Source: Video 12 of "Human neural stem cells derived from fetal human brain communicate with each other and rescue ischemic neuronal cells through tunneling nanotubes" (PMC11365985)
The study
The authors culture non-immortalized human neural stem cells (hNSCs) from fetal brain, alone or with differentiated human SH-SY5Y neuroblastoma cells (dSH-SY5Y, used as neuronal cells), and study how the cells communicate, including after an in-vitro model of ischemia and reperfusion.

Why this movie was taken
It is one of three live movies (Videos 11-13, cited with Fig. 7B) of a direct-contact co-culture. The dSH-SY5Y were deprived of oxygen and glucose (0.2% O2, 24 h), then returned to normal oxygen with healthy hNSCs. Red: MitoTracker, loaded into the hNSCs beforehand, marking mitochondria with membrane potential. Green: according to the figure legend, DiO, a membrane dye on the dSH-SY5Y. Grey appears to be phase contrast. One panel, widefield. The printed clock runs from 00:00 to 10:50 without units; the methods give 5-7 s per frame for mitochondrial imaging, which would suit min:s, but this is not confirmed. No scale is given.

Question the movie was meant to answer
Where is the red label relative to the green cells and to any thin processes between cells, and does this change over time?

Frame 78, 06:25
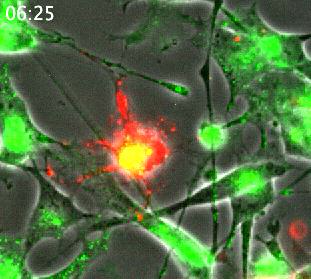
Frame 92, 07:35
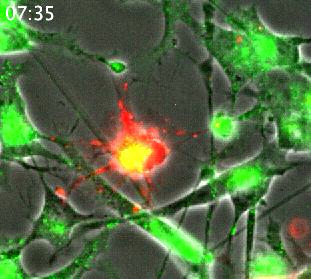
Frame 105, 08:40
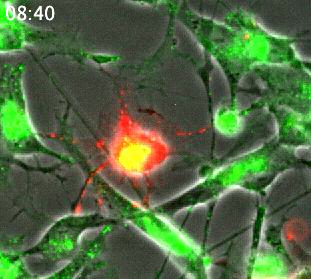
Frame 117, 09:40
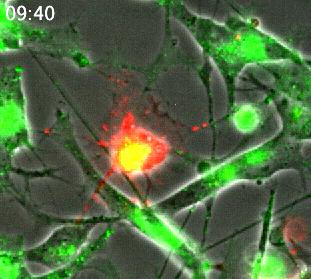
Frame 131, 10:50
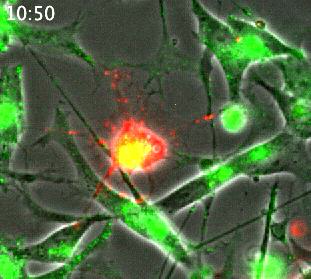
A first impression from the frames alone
Rounded dSH-SY5Y cell springs back toward the hNSC filament when its tether appears to let go, and the mitochondrial beads extend at about the same time. Seen: the rounded cell is drawn away from the slender process up to about 09:40, with a short DiO tether on its far side and a thin thread back to the slender process at about the height of the MitoTracker beads. Between frames 117 and 119 the cell jumps back by a sizeable part of its diameter, and its far-side tether looks detached by frame 119. Over the same interval two compact MitoTracker bodies become a row reaching the slender process. Inference: the cell was held in a tug-of-war, so some of the later approach between filament and cell is elastic recoil, not targeting by the hNSC. The thin thread is roughly in line with the beads, so it could be an unlabelled continuation of the hNSC filament. A slackened filament would be expected to shorten, yet the beads extend, so release of tension may let mitochondria move outward. The notes describe the approach but not the sudden recoil.

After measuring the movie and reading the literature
Stretched cell snaps back when its tether thins
In the one event seen, a rounded neuron-like cell being drawn sideways sprang back by about half its width as the strand on its far side thinned and disappeared, but the nearby stem-cell mitochondria did not measurably advance until later, so the snap looks like ordinary elastic recoil.

Untested first: no strand was cut, no force measured, and the stem-cell membrane is unlabelled. Tension and the source of the pull are inference. Everything below concerns one cell and one event.

A rounded neuron-like (dSH-SY5Y) cell lies between a stem cell with red mitochondria on its left and a large dye-filled cell on its right. The first reader saw it pulled away, spring back, and the red beads extend at about the same time. The first two are real; the third is not supported.

The cell moved right about 15 pixels over frames 109-117, returned almost 13 pixels (about 4.5 um, half its width) by frame 119, and stayed. The field did not shift, and the phase scan flagged only this jump. In frame 118 the phase image shows the cell still at the right, while the DiO image shows it 6.7 pixels further left, against a usual offset of 0.5 +/- 0.5 pixel in 35 frames. Much of the movement fell between exposures of one time point, which speaks against gradual crawling whatever the clock unit.

The far-side strand thinned from frame 116, had almost no dye beside the cell by 117-118, and left a gap from 119 while its stump withdrew. A weak line may persist in frame 118, so the break is not resolved. Thinning, recoil and plateau fit release of stored tension; active contraction remains possible.

What pulled it back is open. A thick dye-positive process attached to the top of the cell lies directly above its resting place, an anchor the first reader did not consider. The left thread also carries dye in frames 117-118, but over frames 114-118 only 30 of 53 thread pixels beat every matched control, so a stem-cell share cannot be excluded.

The leading bead moved -1.3 to +0.7 pixel across the recoil in 7 of 8 settings, as most control windows did; the lowest threshold in one movie gave +4.3. The clear advance begins about frame 124, after the cell had stopped.

Videos 11 and 13 are the same recording. None of three stem-cell recordings showed such a recoil, weak evidence since none contains these cells. The paper does not mention the event; Fig. 7B ends at 03:25, and Supplementary Figs 2 and 3 do not show it. Stretch-failure-recoil, elastic breakable tubes and abrupt passive tail release are known. What remains is a caution: in this movie, filament-to-cell distance changed abruptly because the cell moved.

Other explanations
1. The hNSC filament was the opposing rope (first reader's tug-of-war), about 0.15 as the main pull. Test needed: hNSC membrane label; cannot be run. For: the thread is roughly in line with the beads; thread DiO evidence is mixed (30 of 53 pixels); the slender process bows left by about 1 px in frames 114-117 and not at 118. Against: thread DiO-positive in frames 117-118; no bead shift along the row in 7 of 8 settings; the bow is gone in the frame 118 phase image, before most of the recoil, and thread and beads contaminate that measurement.

2. Tension release lets mitochondria move outward, about 0.04. Test: tip step against control windows, came out against in 7 of 8 settings. For: +4.3 px at the lowest threshold in Video 11, and a later advance, though it starts about six frames after the recoil. A delayed link cannot be excluded from one event.

3. Active contraction to the left without tether failure, about 0.15. Test needed: myosin inhibition or a cut; cannot be run. Against: most movement within one cycle, then a plateau. For: the break itself is unresolved.

4. Artefact, about 0.02. Against: zero field shift; seen in three channel pairs. The half-cell look of frame 118 is a channel-timing effect.

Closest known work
Nearest, PMC6414652 (opened): stretch, then adhesion failure, then sudden recoil and cell translocation. Differs: fibroblast-type cells, energy stored in matrix fibres.

PMC9551289 (opened): TNTs in HEK293 cells are elastic (79 pN/um); pairs separating faster than 0.5 um/min tend to break them. Differs: recoil of a cell body not in the passages read.

PMC10881163 (opened): states that mesenchymal tail retraction looks abrupt and often passive, through release of adhesions. Differs: substrate adhesion, not a cell-cell strand.

PMC7490296 (opened): tension in the leading process and weaker soma adhesion move neurons. Differs: no spontaneous tether failure in the passages read.

PMC13578904 (abstract only): contraction in nanotubes pulled from axons. PMC5478281 (abstract only): axon tension controls zippering.

Left as new: only the setting, one unreported event in a dSH-SY5Y/hNSC co-culture, timed by a channel offset.

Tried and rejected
Beads extending with the recoil: not supported by tip tracking, except at the lowest threshold in one movie. Bowing of the slender process as a tension gauge: about 1 px, and the tracker jumped to other features in many frames. Videos 11 and 13 as repeats: same recording. Thread as clearly DiO-labelled along its length: weakened to mixed. Clock unit: not settled by image change; Fig. 7B says min.

